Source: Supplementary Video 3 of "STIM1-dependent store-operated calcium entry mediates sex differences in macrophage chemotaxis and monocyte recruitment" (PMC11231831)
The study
The authors grow macrophages from the bone marrow of male and female mice, with or without the calcium-store sensor STIM1, and test how sex, inflammatory state and store-operated calcium entry relate to movement toward the chemoattractant complement C5a.

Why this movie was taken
It illustrates the assay used to look at membrane behaviour on the side of the cell facing a local C5a source. The cells are male bone marrow-derived macrophages on a fibronectin-coated coverslip, bathed in flowing salt solution at 37 °C; the genotype is not stated for this movie, but is presumably wild type. The glass micropipette, at the top of the frame, holds 10 nM C5a and by the methods is placed 30 to 40 µm from the cell, giving 20 ms pulses every second. Single panel, transmitted light (phase contrast in the text), greyscale, no fluorescent marker. By the methods, images were taken every 2 s; the printed clock runs from 00:00 to 04:48 min:sec. No scale bar.

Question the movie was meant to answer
How do the cell's shape, edge and position behave over time when C5a is delivered from one side?

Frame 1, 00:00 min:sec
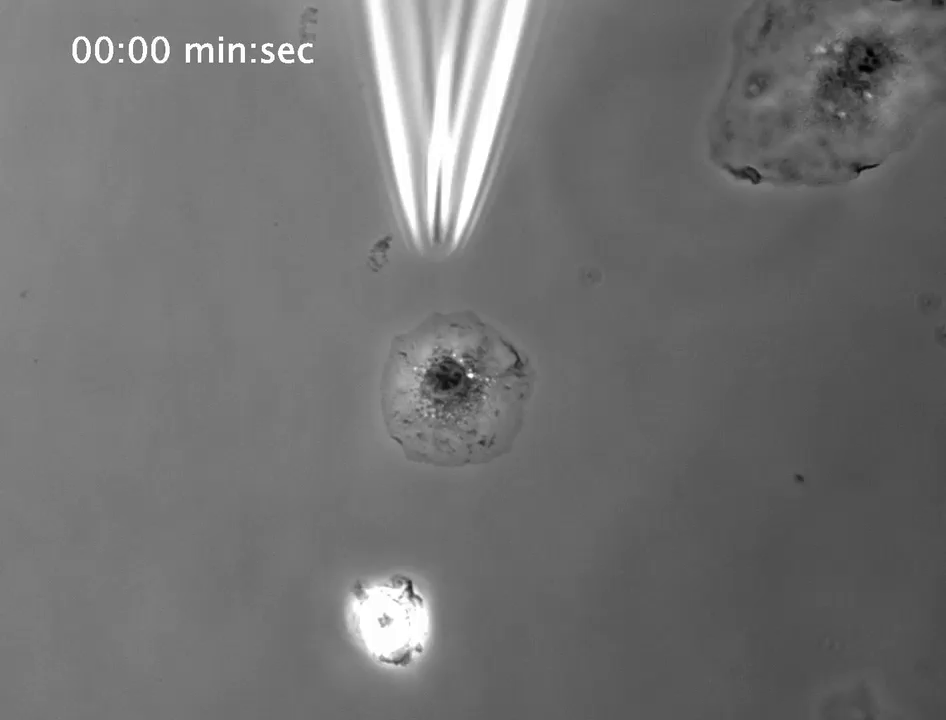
The macrophage just beyond the pipette tip is spread and not yet polarised toward the C5a source. It sits on fibronectin, which its integrins grip, as a nearly round, flat sheet. Thin lamella surrounds a thick centre of dark, probably nuclear, material and refractile granules, likely vesicles and lysosomes. A dark fold on one flank, off the pipette axis, is probably a ruffle, and smaller dark folds or ridges dot the lamella, so the surface already looks active without one dominant front.

From other work, C5a binds the Gi-coupled receptor C5aR1. PI3K and Rac then drive Arp2/3-branched actin to push the membrane out, while Rho and myosin II contract elsewhere. The same receptor activates phospholipase C, and IP3 empties the calcium store; STIM1 senses this and opens Orai channels. None of these signals is visible here, as contrast comes only from thickness and refractive index.

The experiment asks whether a one-sided supply of C5a biases this edge into protrusion, and whether the body follows. Two neighbours offer comparison: a larger spread cell off to the side, and a rounded, highly refractile cell farther from the pipette, which is thick and poorly spread, perhaps loosely attached or unhealthy. A single frame cannot show whether any edge is moving.

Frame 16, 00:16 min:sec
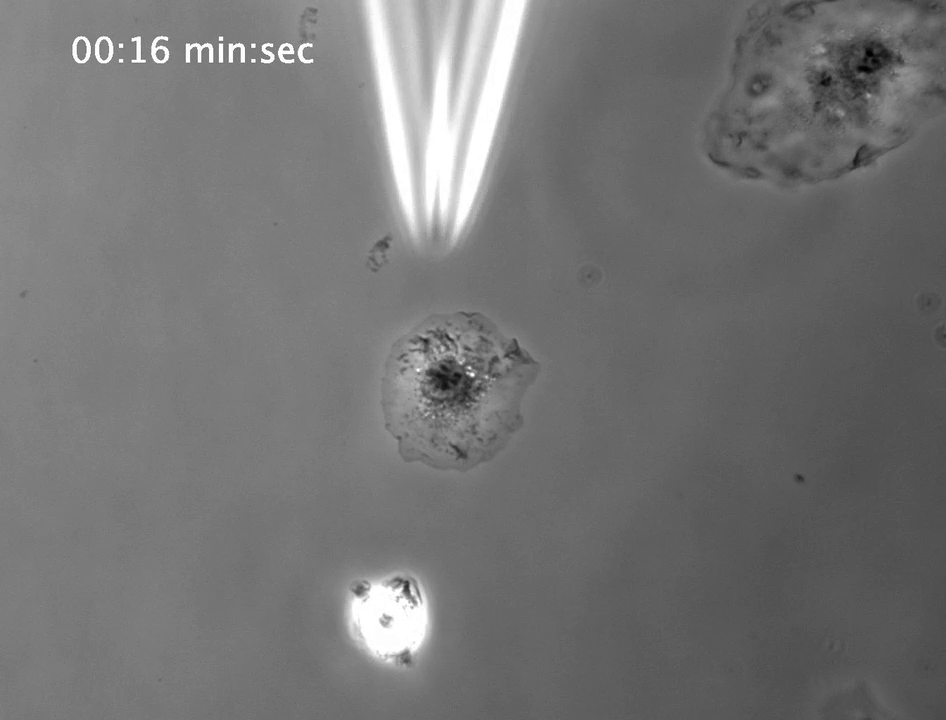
The macrophage is ruffling its upper surface on the side toward the C5a source, before that edge has gained ground. From about 8 s, dark folds multiply over the lamella between the nucleus and the pipette-facing margin, and by 16 s they crowd this half. A slight focus shift may sharpen the last view, but the folds build up before it. The margin beyond them has barely moved, so new actin is probably lifting membrane into dorsal ruffles rather than pushing the adherent edge forward.

In other chemoattractant-stimulated leukocytes, Rac- and Arp2/3-driven actin assembly rises within seconds, which fits this speed, although the start of pulsing is not marked.

Polarity is incomplete. The flank ruffle has drawn out into a small point, the margin below it has become indented, and the far edge has crept slightly outward with a fold of its own. The larger neighbour also reshapes its edge, so some activity may be spontaneous or due to spreading C5a.

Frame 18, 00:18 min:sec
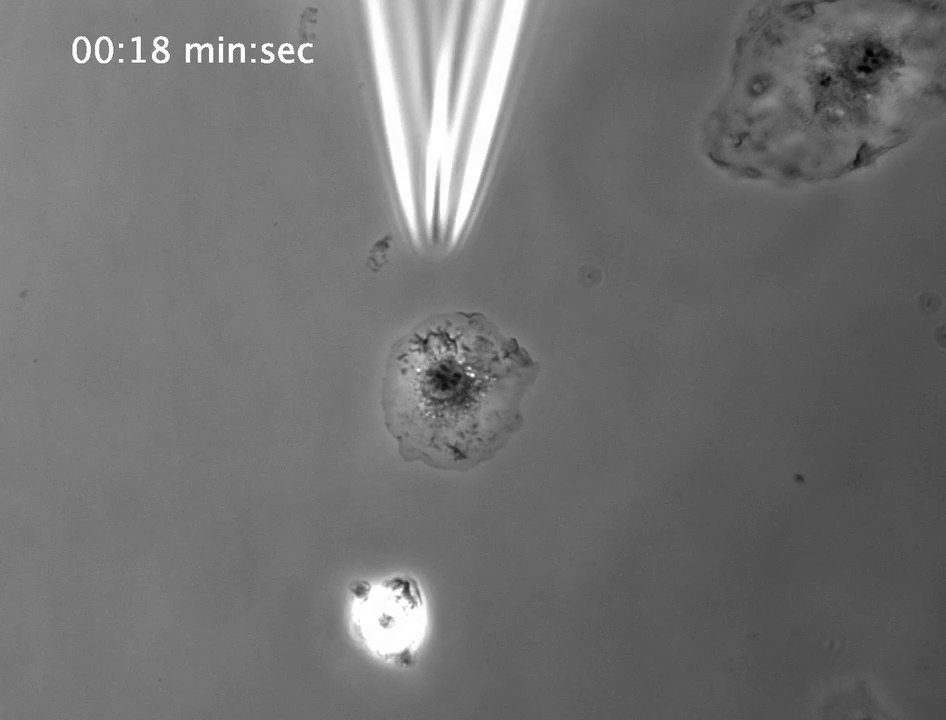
The macrophage keeps remodelling its upper surface on the C5a-facing side without moving its adherent edge. In two seconds, the many short, separate folds between nucleus and pipette-facing margin have become fewer, darker and partly joined, forming branched ridges that arch over that side of the nucleus. Probably neighbouring dorsal ruffles are growing taller and merging as branched actin keeps assembling beneath them. In other macrophages, such ruffles can close into macropinosomes, but no new vacuole is visible here.

The margin beyond the ridges holds its position, as do the nucleus and granules around it, so there is still no net advance. The flank ruffle has lost some of its sharp, dark point and looks more broken up, as expected of a short-lived fold, but this is a small change.

The pipette tip looks sharper while the cell's focus barely changes, so the pipette was probably being adjusted in height; C5a delivery may therefore not yet be steady.

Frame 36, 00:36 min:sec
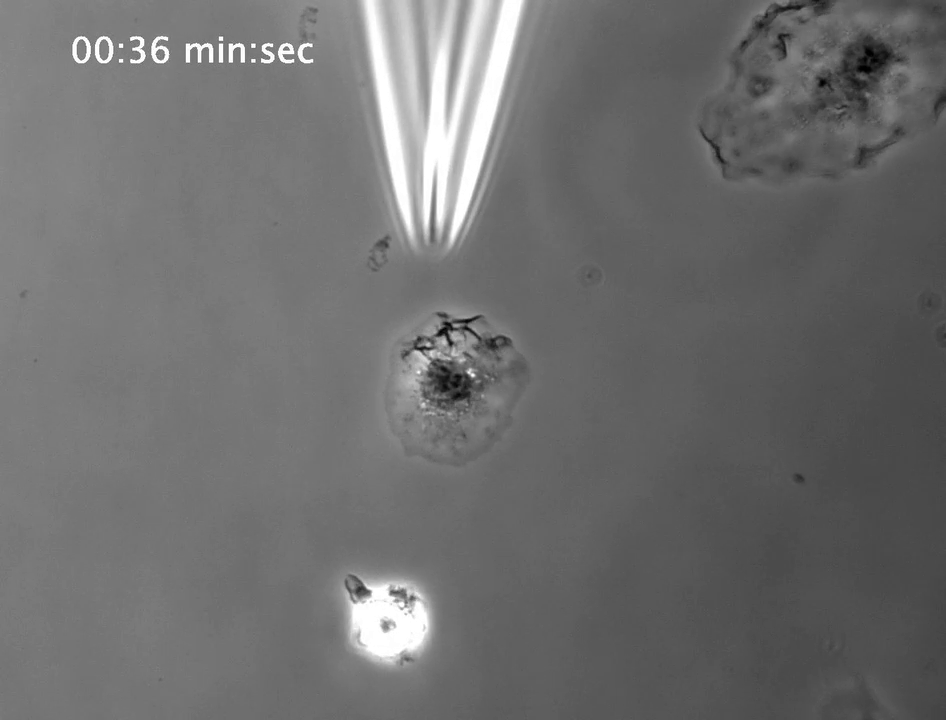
The macrophage is concentrating its ruffling on the C5a-facing side while the opposite lamella goes quiet. The ridges there darken and join into a branched network, which moves outward from beside the nucleus to the margin by 36 s. Folds at the far end briefly strengthen until about 26 s, then fade, leaving smooth lamella. This is the first clear front-back polarity, probably Rac-Arp2/3 actin assembly favoured nearest the source and suppressed elsewhere.

The cell still does not advance: its front margin and nucleus hold position. The flank point withdraws while its ruffle curls inward into a loop, possibly a macropinocytic cup, although no closure is seen. The far and side margins draw in slightly, so the outline narrows, perhaps through myosin II contraction or membrane being taken up into ruffles.

The larger neighbour also builds edge folds, and the rounded cell extends a blunt projection, so it is active despite spreading poorly. Spreading C5a or spontaneous activity could explain both.

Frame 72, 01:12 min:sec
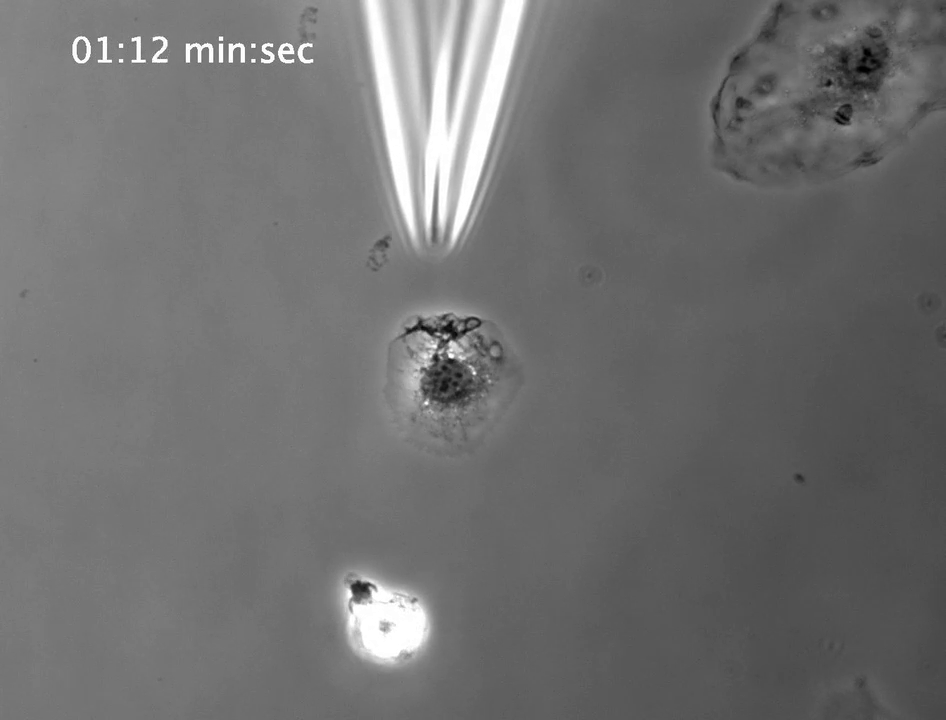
The macrophage gathers its C5a-facing ruffles into one dense front and probably seals its first macropinosome on the flank. Between 00:36 and 00:54 the separate branches draw together; by 01:12 they form a dark band along the front margin, joined to the nuclear region by a short stalk. This is probably sustained branched-actin assembly with ruffles fusing sideways.

The flank loop behaves like a macropinocytic cup. It stays traceable throughout while its dark folds fade, and from about 01:00 it is a smoother, rounder, pale-centred vacuole that shifts slightly inward. Closure is therefore likely, although phase contrast cannot show the moment of sealing. Small loops in the front band may be further cups, still unclosed.

The front margin and nucleus gain almost no ground, while the far edge retracts by about 6% of the starting cell width, so the rear gives way before the front advances. Myosin II contraction or membrane uptake could explain this.

The larger neighbour pulls back its near edge, loses folds there and raises a dark ruffle near its nucleus, away from the pipette, so ruffling alone does not prove a directional response.

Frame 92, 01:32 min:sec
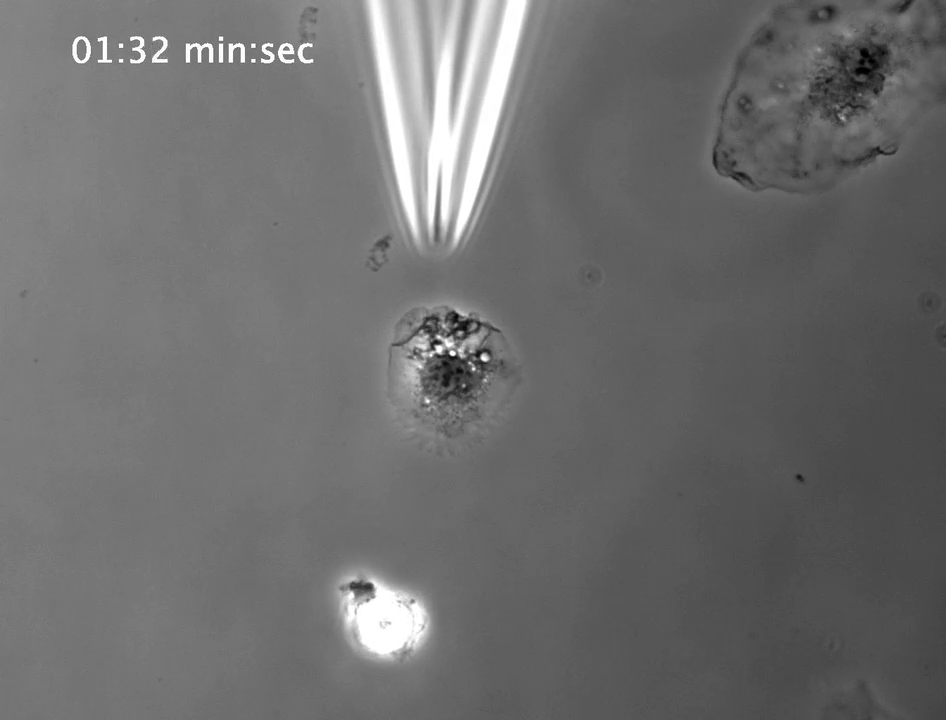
The macrophage turns its ruffled front into what are probably macropinosomes, and pushes thin membrane past it for the first time. The dark band loosens into rings and loops from about 01:22, and by 01:32 several small bright, round bodies lie between it and the nucleus. Fluid-filled vacuoles look bright in phase contrast, so ruffles are probably closing over medium and the vacuoles moving inward; a slight focus change may exaggerate their brightness. The earlier flank vacuole, now smaller, brighter and nearer the nucleus, supports the macropinocytosis reading, perhaps shrinking by losing water and membrane.

Thin lamella appears beyond the dark folds on one shoulder from about 01:16 and bulges farther by 01:32, probably as branched actin spreads outward. The nucleus begins to creep toward the pipette, by about 3% of the starting cell width, while the far margin becomes finely fringed, perhaps by retraction fibres. Slow body movement therefore starts together with the frontal extension.

The larger neighbour's ruffle near its nucleus rounds into a ring and fades while its near edge re-extends slightly; the rounded cell's projection shortens. Cup-like ruffling is therefore not unique to the pipette-facing side.

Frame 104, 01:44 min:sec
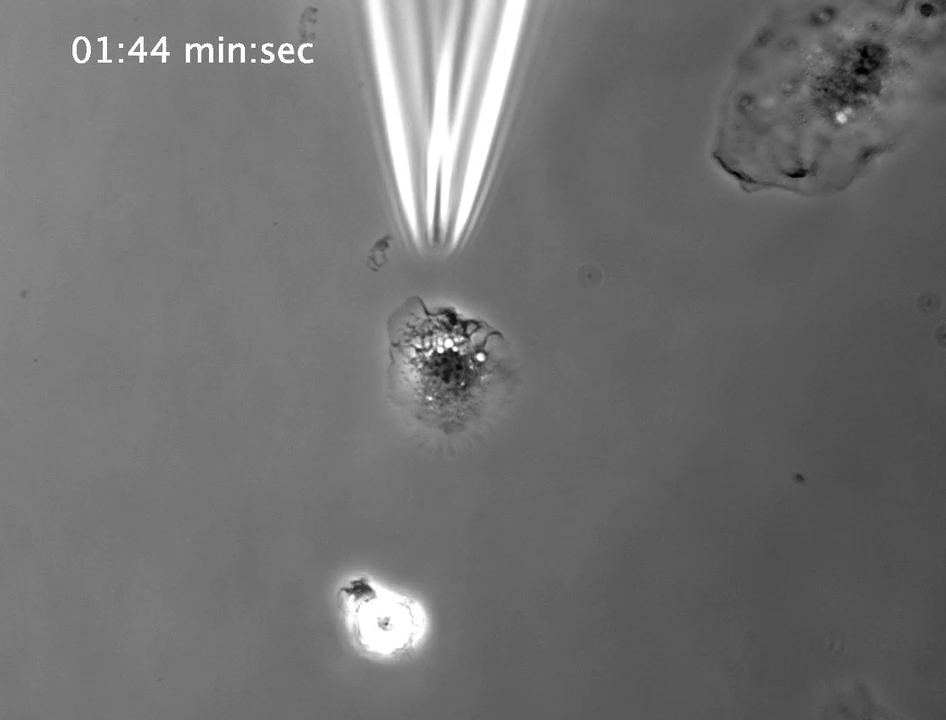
The macrophage now pushes out a thin, adherent-looking sheet toward the C5a source, separate from its dorsal ruffles. From about 01:36, the smooth veil that had begun beside the pipette axis spreads farther past the dark folds, ending in a blunt peak by 01:44. Its flat, pale look suggests a lamellipodium, probably driven by branched actin under Rac control. The fold that bordered this region breaks into a fine network behind it, while a compact dark ruffle stays at the central margin and another curls into a hook beside it.

Bright, round bodies gather in a row against the front of the nucleus, as expected if macropinosomes move inward, though their origin cannot be traced individually. The flank vacuole stays nearly in place. The nucleus keeps creeping forward, by about 2% of the starting cell width in these 12 seconds, and the fringed rear draws in slightly. The body is therefore following, but more slowly than the sheet extends.

The larger neighbour gains a dark edge fold and a bright body near its nucleus, probably another macropinosome, so uptake alone remains a poor sign of directional sensing.

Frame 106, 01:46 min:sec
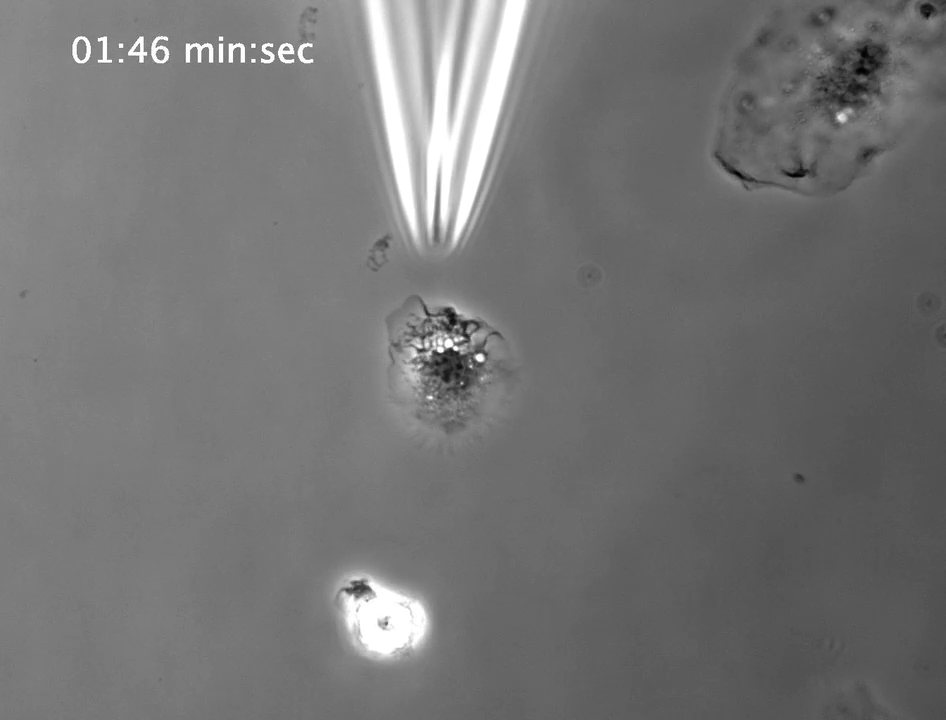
The macrophage holds its newly extended lamellipodium toward the C5a source, with almost no further gain in these two seconds. The blunt peak stays at the same distance from the pipette, and only the sheet's outer shoulder may have filled out slightly. The thin membrane is therefore not collapsing back at once, which fits actin assembly balancing rearward flow, perhaps with new adhesions beneath it, though two seconds cannot show that it is stable.

The ruffles behind it keep remodelling. The dark fold beside the central ruffle now outlines a clearer loop, possibly another macropinocytic cup, but no closure is seen. The bright, round bodies stay against the front of the nucleus and the flank vacuole holds its place, so any inward transport is too slow to detect here. The nucleus and fringed rear show no clear step either, because the body's creep is too slow to judge over two seconds.

The larger neighbour's edge fold becomes thinner and more branched, again showing ruffle turnover without clear directional bias.

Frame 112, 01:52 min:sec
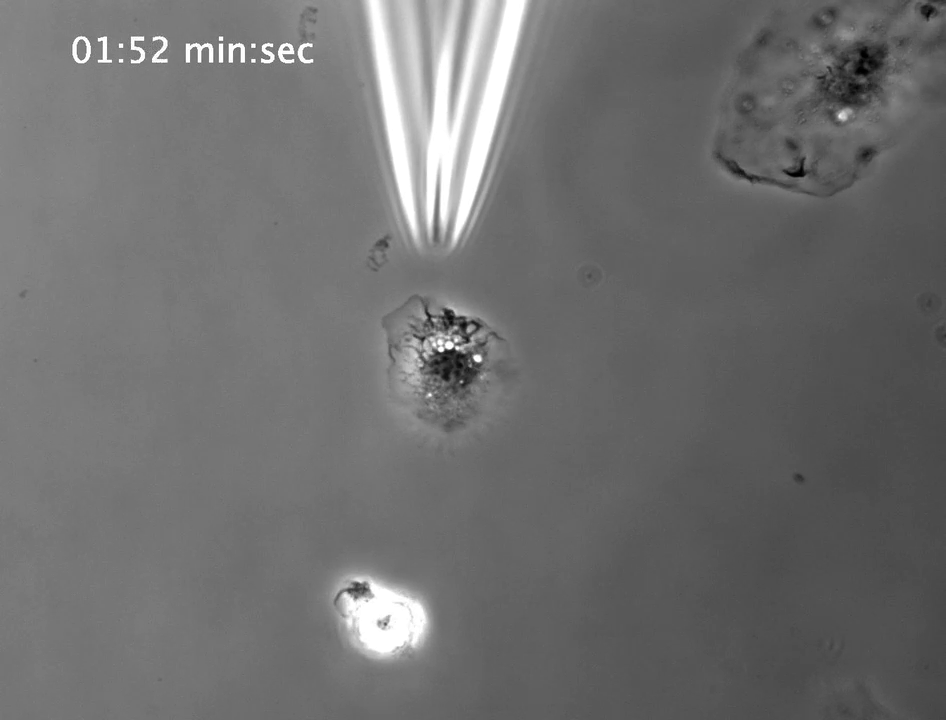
The macrophage widens its new lamellipodium sideways rather than driving it closer to the C5a source. Over six seconds the sheet's outer shoulder fills out away from the pipette axis while the blunt peak stays put, so the front broadens. Actin assembly is probably now outpacing rearward flow along the sheet's side but only matching it at the peak. The sheet's persistence supports a real, if short, extension, although adhesion to the fibronectin is still inferred.

Behind it, the fold running to the peak draws back slightly, and a faint pale veil first shows between the peak and the central ruffle, nearer the pipette axis. Thin branched ridges reach farther down the sheet's flank. The hooked ruffle on the opposite side uncurls into a straighter branch, so it has not sealed into a macropinosome; the loop beside the central ruffle also remains unclosed. Bright bodies stay against the nucleus, which creeps forward by only about 1% of the starting cell width.

The larger neighbour's edge fold thickens again, and the rounded cell's projection forms a clearer loop, so membrane remodelling continues in all three cells.

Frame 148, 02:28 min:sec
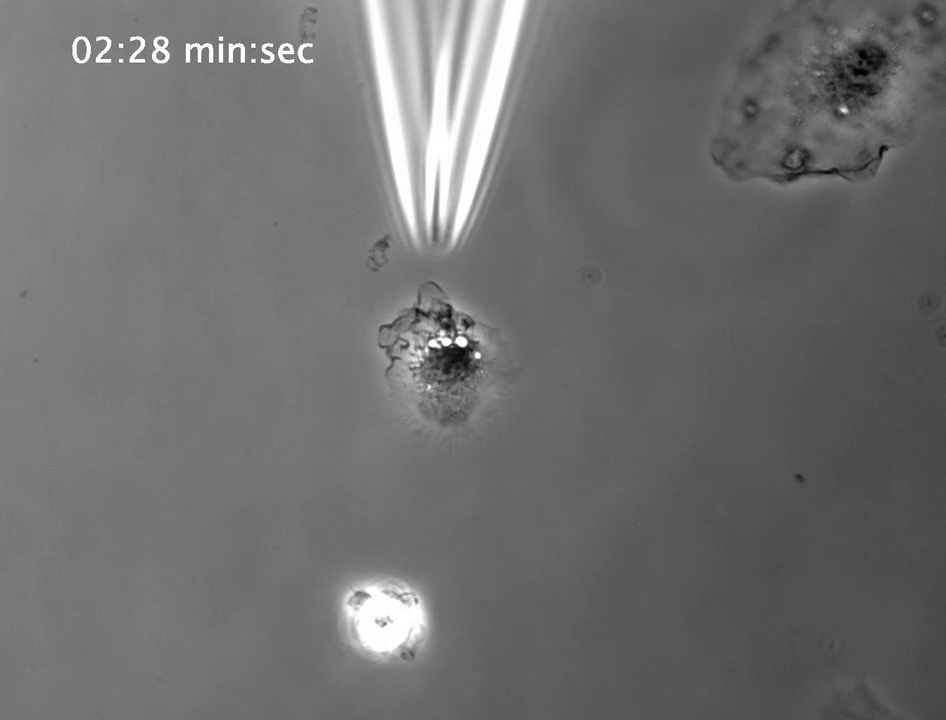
The macrophage replaces its first broad lamellipodium with a narrower protrusion aimed almost straight at the C5a source. The first sheet's edge thickens and folds from about 01:58, becoming crumpled by 02:28, probably because poorly anchored membrane lifts and is swept back by actin flow. Meanwhile, smooth membrane emerges beside it on the pipette axis from about 01:54 and lengthens into a rounded lobe, now the cell's closest point to the tip. Local Rac-Arp2/3 activity has probably shifted there, suggesting the front is steered by retrying protrusions rather than holding one.

One macropinosome can now be followed from ruffle to vacuole. The loop beside the central ruffle shrinks and brightens from about 02:06, rounds up into a single bright body and settles against the nucleus by about 02:16. In other macrophages, ruffles likewise form cups, close and move inward (PMC4310286). Neighbouring bright bodies also merge, two becoming one near 01:56, and only a few large ones remain.

The nucleus creeps forward by about 4% of the starting cell width while the rear draws in, so the body follows slowly. The larger neighbour draws in its near edge and curls its ruffle into a ring; the rounded cell withdraws its projection. Neither extends toward the pipette, which makes the central cell's directed lobe more telling than ruffling alone.

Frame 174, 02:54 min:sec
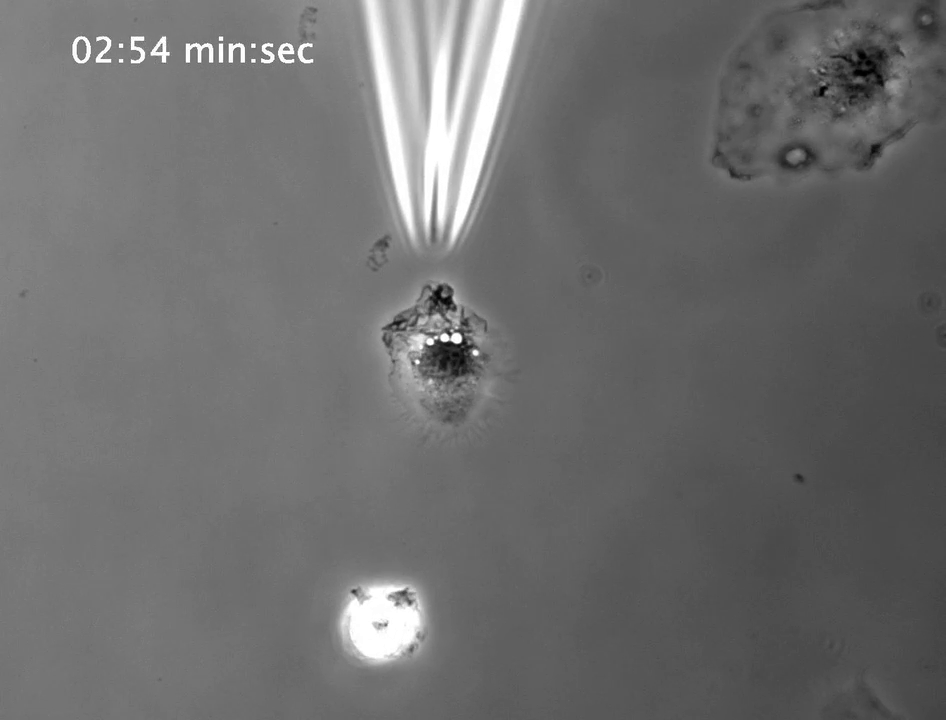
The macrophage gathers its actin activity at the tip of its directed lobe, which thickens and ruffles without getting closer to the C5a source. A dark fold grows along one side of the lobe from about 02:32, and by 02:54 the smooth tip is a compact, looped knob. Branched actin is probably still assembling there, but is lifting membrane upward rather than extending an adherent sheet.

The crumpled flank sheet meanwhile draws into a sharp shoulder, the opposite shoulder gains angular folds, and the front tapers toward the pipette. The side and rear lamella narrow, leaving fine fibres outside the margin, probably retraction fibres. Myosin II tension could explain this, and the nucleus creeps forward by about 2% of the starting cell width. The large vacuoles persist in front of it, so any processing is slow.

The larger neighbour loses edge folds, raises ruffles over its nucleus and shows a clearer ring-shaped vacuole. The rounded cell's two folds on its pipette-facing side, present in some form since the start, darken and become more compact without extending.

